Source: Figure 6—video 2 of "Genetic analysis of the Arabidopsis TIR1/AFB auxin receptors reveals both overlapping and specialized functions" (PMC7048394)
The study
The authors combine loss-of-function mutations in the six Arabidopsis thaliana TIR1/AFB auxin receptor genes in all possible ways and examine what each gene contributes to growth, development and auxin responses.

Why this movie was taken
It belongs to a set of short time-lapse recordings measuring root growth over minutes in different receptor mutants, with or without auxin. According to the caption, both panels show the afb1-3 mutant, which lacks functional AFB1; the genotype is not printed in the frames. Left panel: root tip on mock medium (DMSO, the solvent). Right panel: root tip on 10 nM IAA, the main natural auxin. Five-day-old seedlings were moved to chambers with agar medium already containing DMSO or IAA (transfer took 45–60 s), then imaged with a 4× lens. The images are greyscale; no fluorescent marker is described. One image every 25 s for 20 min, about 50 images; each seems to be repeated about three times in the file. No clock is printed. Scale bar 100 µm.

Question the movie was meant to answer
How do afb1-3 root tips grow over 20 min on mock medium and on 10 nM IAA?

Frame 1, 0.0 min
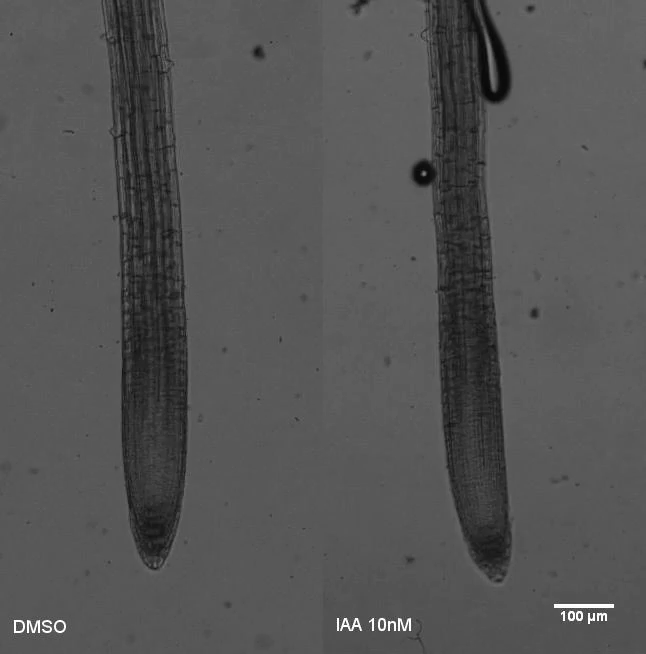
Two *afb1-3* Arabidopsis root tips are at the start of a growth test, one on solvent and one on 10 nM IAA. In each, the dark patch behind the tapered tip is probably the starch-rich columella of the root cap, with the meristem's small, dense cells above it. Farther shootward the cross-walls spread apart as cells leave the meristem and elongate, and small rounded bulges on the older epidermis of both roots are probably emerging root hairs.

Over minutes, the tip advances mainly because elongating cells take up water while their acidified walls yield; division adds little length on this timescale. In wild-type roots, auxin is known to slow this expansion within about 2 min, alongside wall alkalinization, membrane depolarization and calcium entry, through a route that does not wait for new gene expression (PMC10264606). The experiment asks whether roots lacking AFB1 still make that rapid response through the remaining receptors.

Both roots look intact and comparably zoned, with no visible swelling or damage. The IAA root has already met auxin during the 45–60 s transfer, so its earliest response may be missed and its own pre-treatment rate is unknown. A single frame cannot show growth; the tips' later advance will.

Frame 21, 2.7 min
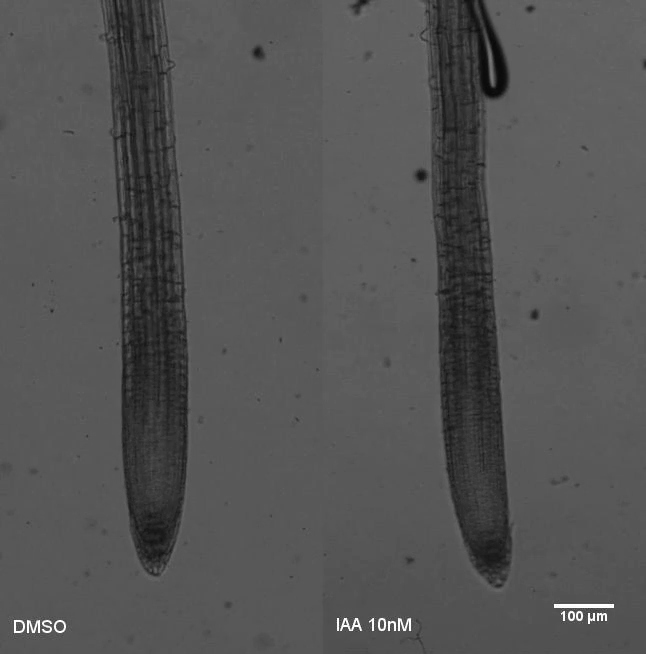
Both *afb1-3* roots are growing, so 10 nM IAA has not stopped expansion in the root lacking AFB1. Against nearly stationary background specks, the DMSO tip advances about 10 µm and the IAA tip about 8.5 µm, or roughly 3.5 and 3 µm per minute. The older epidermis with its bulges barely moves, while the columella and meristem travel forward with the tip. The new length is therefore being added between them, mostly in the elongation zone, where cells are probably taking up water against yielding walls and pushing the meristem ahead.

Continued growth on IAA fits a weakened rapid auxin response, since wild-type roots are known to slow within this time. It does not show that the response is absent: the advance on IAA is about 15% smaller, which could be partial inhibition through TIR1 and the other AFBs or simply root-to-root variation. With no wild-type root here, the longer record must settle whether the gap persists.

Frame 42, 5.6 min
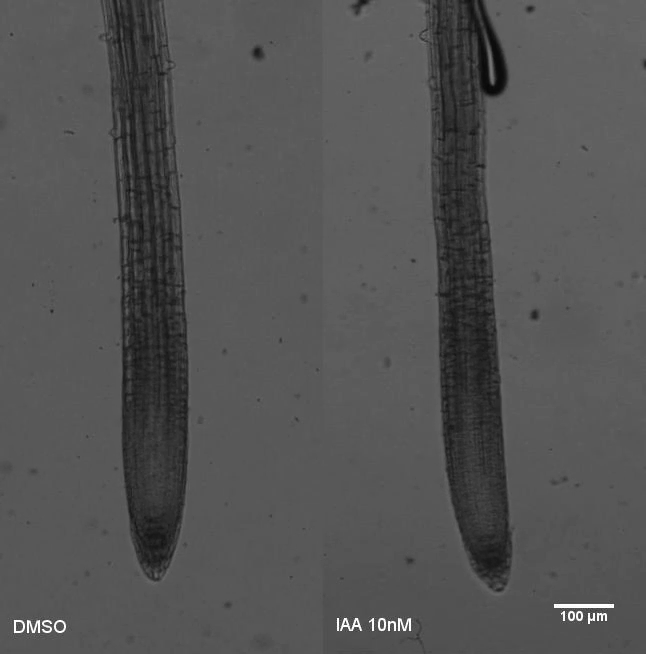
Both *afb1-3* roots keep elongating, but each more slowly than at the start. The DMSO tip advances about 8 µm and the IAA tip about 7 µm, roughly 2.7 and 2.3 µm per minute, so the IAA root stays about an eighth behind. The slowing is gradual and appears on solvent too, which points to settling after transfer or to chamber conditions rather than to auxin.

Movement is graded along the IAA root. Hair-bearing epidermis stays almost still, cross-walls in the region of short, widening cells shift by a little over half the tip's distance, and the cap moves farthest. Expansion is therefore probably shared among many cells, each lengthening slightly and pushing those nearer the tip forward.

More than five minutes into the recording, the IAA root shows no arrest or progressive slowing relative to its partner. This supports a weak rapid response without AFB1, although a small inhibition through TIR1 or other AFBs cannot be told from individual variation with one root per treatment.

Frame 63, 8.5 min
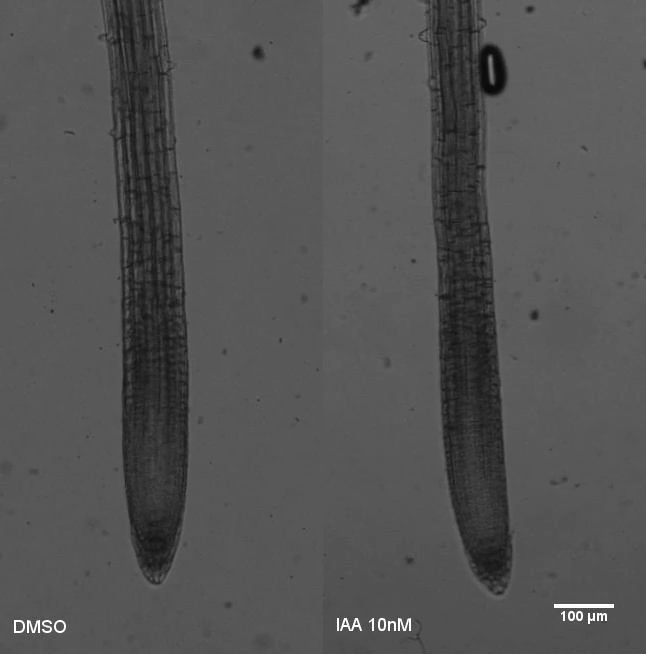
Both *afb1-3* roots are still elongating and still slowing together. The DMSO tip advances just over 6 µm and the IAA tip about 5.5 µm, near 2 µm per minute each, in small steps with no pause or burst. The IAA root remains behind by about the same fraction as at the start, so the small lag on auxin has neither closed nor grown.

The decline since the start is real in both roots, so IAA need not be the cause. Handling, microscope light or conditions in the chamber may be reducing wall yielding or water uptake.

In the IAA root, the hair-bearing epidermis again stays almost put while cross-walls in the early elongation zone shift about half as far as the cap, so expansion remains distributed on both sides of them. Bulges on the older epidermis of both roots now stand about 3 µm farther out than at the start, probably root hairs emerging with or without IAA. Sustained growth still fits a weak rapid response without AFB1, but one root per treatment cannot exclude slight inhibition.

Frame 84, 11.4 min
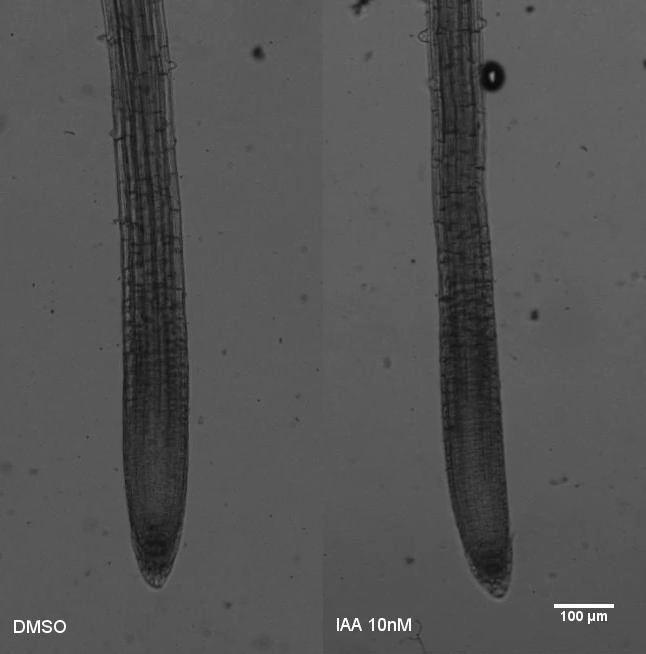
Both *afb1-3* roots keep elongating at their slowest pace so far: the DMSO tip advances between 5.5 and 6 µm and the IAA tip just under 5 µm, about 2 and 1.6 µm per minute, in small steps without a pause. The decline is levelling off in both, and the DMSO root may be picking up slightly by the end of this interval. Turgor and wall yielding are probably near a steady balance in both elongation zones, and a shared low point makes transfer or chamber conditions a likelier cause of the slowdown than IAA.

The hair-bearing epidermis shifts only slightly while the cap moves farther, so expansion still lies mainly between them. Bulges on both roots push out by another 1.5 µm or so, while the neighbouring root surface does not move outward, which favours early hair growth over a focus change.

By now the IAA root has had over 11 minutes in which TIR1 and the remaining AFBs could act, and in other work auxin-induced transcription is detectable by 10 min (PMC4939301). The IAA root still trails by about a sixth, with no clear added slowing, so any inhibition through these receptors is small or not yet expressed as growth.

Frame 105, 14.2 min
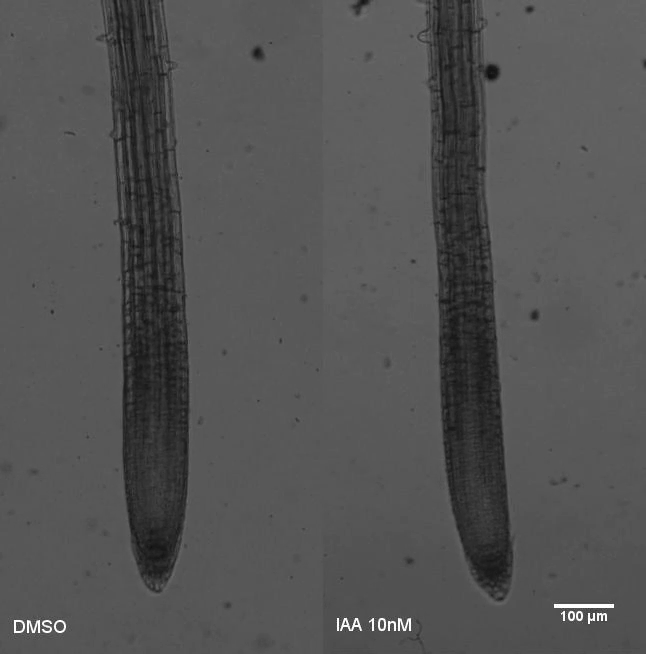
Both *afb1-3* roots are still adding length, but the DMSO root is now speeding up while the IAA root hardly does. The DMSO tip advances about 7 µm and the IAA tip about 5 µm, roughly 2.4 and 1.7 µm per minute, in small steps without a stall or burst. The lag on IAA has therefore widened to more than a quarter. It could be mild inhibition emerging through TIR1 or other AFBs, or the DMSO root may simply be recovering better from transfer.

In both roots, the hair-bearing epidermis is nearly stationary and cross-walls among the short cells shootward of the meristem shift less than the cap. Part of the expansion must therefore lie on the tip side of those walls, probably where cells are leaving the meristem and starting to elongate.

The bulges on the DMSO root reach another 1–2 µm outward, even though one has a fainter outline, so hair growth probably continues there; the clearest bulge on the IAA root gains less than 1 µm. After more than 14 minutes on IAA, sustained expansion still fits a weak rapid response without AFB1.

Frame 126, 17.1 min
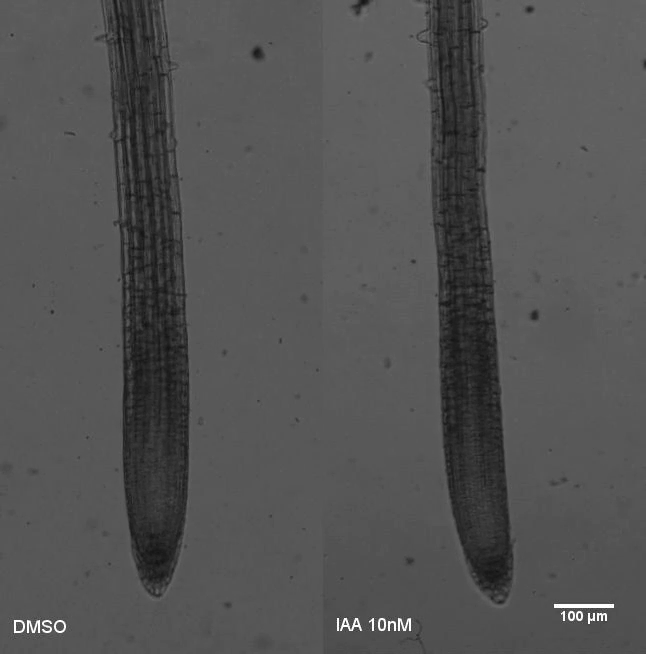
Both *afb1-3* roots keep extending, and the DMSO root speeds up further: its tip advances about 8 µm against just over 5 µm on IAA, roughly 2.7 and 1.9 µm per minute. In the DMSO root, cross-walls at the start of the elongation zone move about half as far as the cap, so cells on both sides of them are probably still expanding.

The IAA root has trailed in every interval, at first by about 15% and now by nearly a third. The gap has widened because the DMSO root has regained much of its early rate while the IAA root has recovered only slightly. Mild inhibition through TIR1 or other AFBs could hold back that recovery, but differences between individual roots could produce the same lag. The IAA root does not stall, which still fits a weak rapid response without AFB1.

Hair-zone bulges push farther out in both roots, by 1–2 µm, most strongly in the DMSO root, so this outgrowth does not depend on IAA.

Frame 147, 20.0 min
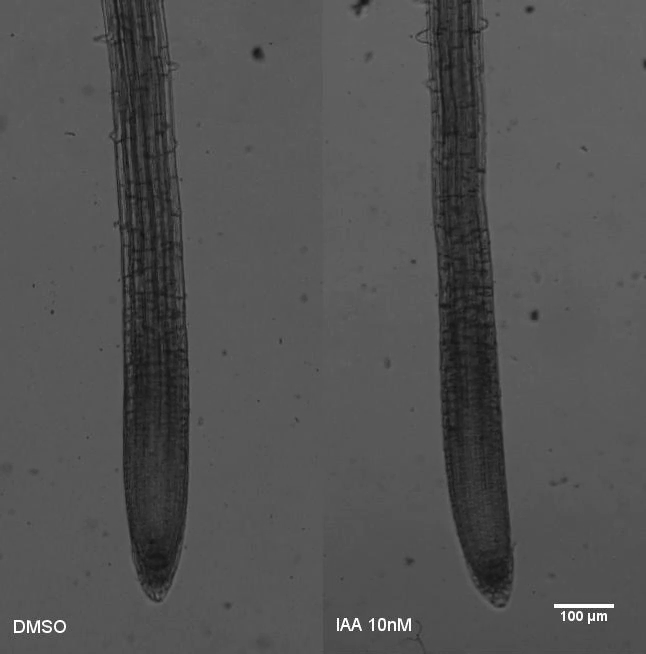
Both *afb1-3* roots are still elongating at the end of the recording, so 20 minutes of IAA has not arrested expansion in the root lacking AFB1. The DMSO tip advances about 8 µm and the IAA tip about 5.6 µm, roughly 2.8 and 1.9 µm per minute, in small steps. The hair-bearing epidermis hardly moves and the early elongation-zone cross-walls in the DMSO root shift less than its cap, so cells on both sides of those walls probably keep taking up water as their walls yield.

Summed over the movie, the DMSO root adds about 53 µm and the IAA root about 42 µm. That modest lag, present throughout and larger in the second half, could be mild inhibition through TIR1 or other AFBs, or ordinary variation between two roots. In other work, AFB1 is the major receptor for rapid growth inhibition (PMC11427834), and sustained growth here fits its loss.

Hair-zone bulges lengthen again, by about 2.4 µm in the fastest on the DMSO root and about 1 µm in the clearest one on IAA. The DMSO one has gained about 11 µm in all and is getting faster, perhaps as it passes from bulging to tip growth.

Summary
Root tips advance when cells leaving the meristem take up water and their walls yield, pushing the meristem and cap ahead. In both *afb1-3* roots, the cap moved farthest, early elongation-zone cross-walls moved less and the hair-bearing epidermis barely moved, placing most new length between the mature epidermis and the cap.

Over 0–5.6 min, the DMSO tip gained about 18 µm and the IAA tip about 15 µm (3.0 and 2.6 µm per minute), both slowing smoothly. From 5.6 to 11.4 min they gained about 12 and 10 µm (2.1 and 1.75 µm per minute), reaching their slowest pace around 9–11 min. From 11.4 to 20.0 min, the DMSO root recovered and gained 23 µm (2.6 µm per minute) while the IAA root gained 16 µm (1.85). Totals are about 53 and 42 µm. Neither root stopped or visibly swelled.

In other work, AFB1 is the major receptor for auxin's rapid growth inhibition (PMC11427834). Sustained growth on IAA fits its loss.

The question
Both *afb1-3* tips grow throughout the 20 min, averaging about 2.6 µm per minute on DMSO and 2.1 on 10 nM IAA. The IAA root grows about a fifth less, without arresting. It trails in every interval, by about 12–17% until 11.4 min and about 30% afterwards. Comparing 0.0 with 20.0 min shows this best; 11.4, 14.2 and 17.1 min show the gap widening as the DMSO root recovers.

The movie answers the question clearly for these two roots, but only partly for the genotype. One root per treatment cannot separate slight inhibition through TIR1 or other AFBs from individual variation, and the first minute on IAA is missing. The movie holds no wild type, but in the study's companion recording one wild-type root gained about 78 µm on mock and another about 26 µm on 10 nM IAA, two-thirds less and already slower in the first minutes. Against that pair, the *afb1-3* difference is small, as expected if AFB1 carries most of the rapid response.

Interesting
1. Both roots slow over about the first 10 min, and only the DMSO root recovers well. The slowdown may reflect transfer, light or chamber conditions; the weak recovery on IAA could be mild, later inhibition through TIR1 or other AFBs. I am confident of the shared slowdown and of the difference between these two roots, but unsure of its cause. Many roots, imaged before and after IAA delivery in a flow chamber with varied light, would test both.

2. Hair-zone bulges protrude progressively in both roots: two on DMSO gain about 11 and 7 µm, and the clearest on IAA about 7 µm, while the root surface beside them stays within about 1 µm. Hairs are therefore probably emerging with or without IAA. I am fairly sure of the outgrowth; too few hairs are visible to compare treatments. Higher magnification with focal stacks and a membrane marker would test it.

3. Cross-walls about 500 µm behind the DMSO tip move about half as far as the tip, so expansion spans both sides of them. Auxin might act unevenly along this gradient. The gradient is fairly certain, auxin's effect on it a guess. Tracking cell walls in wild type and *afb1-3* would map local strain.

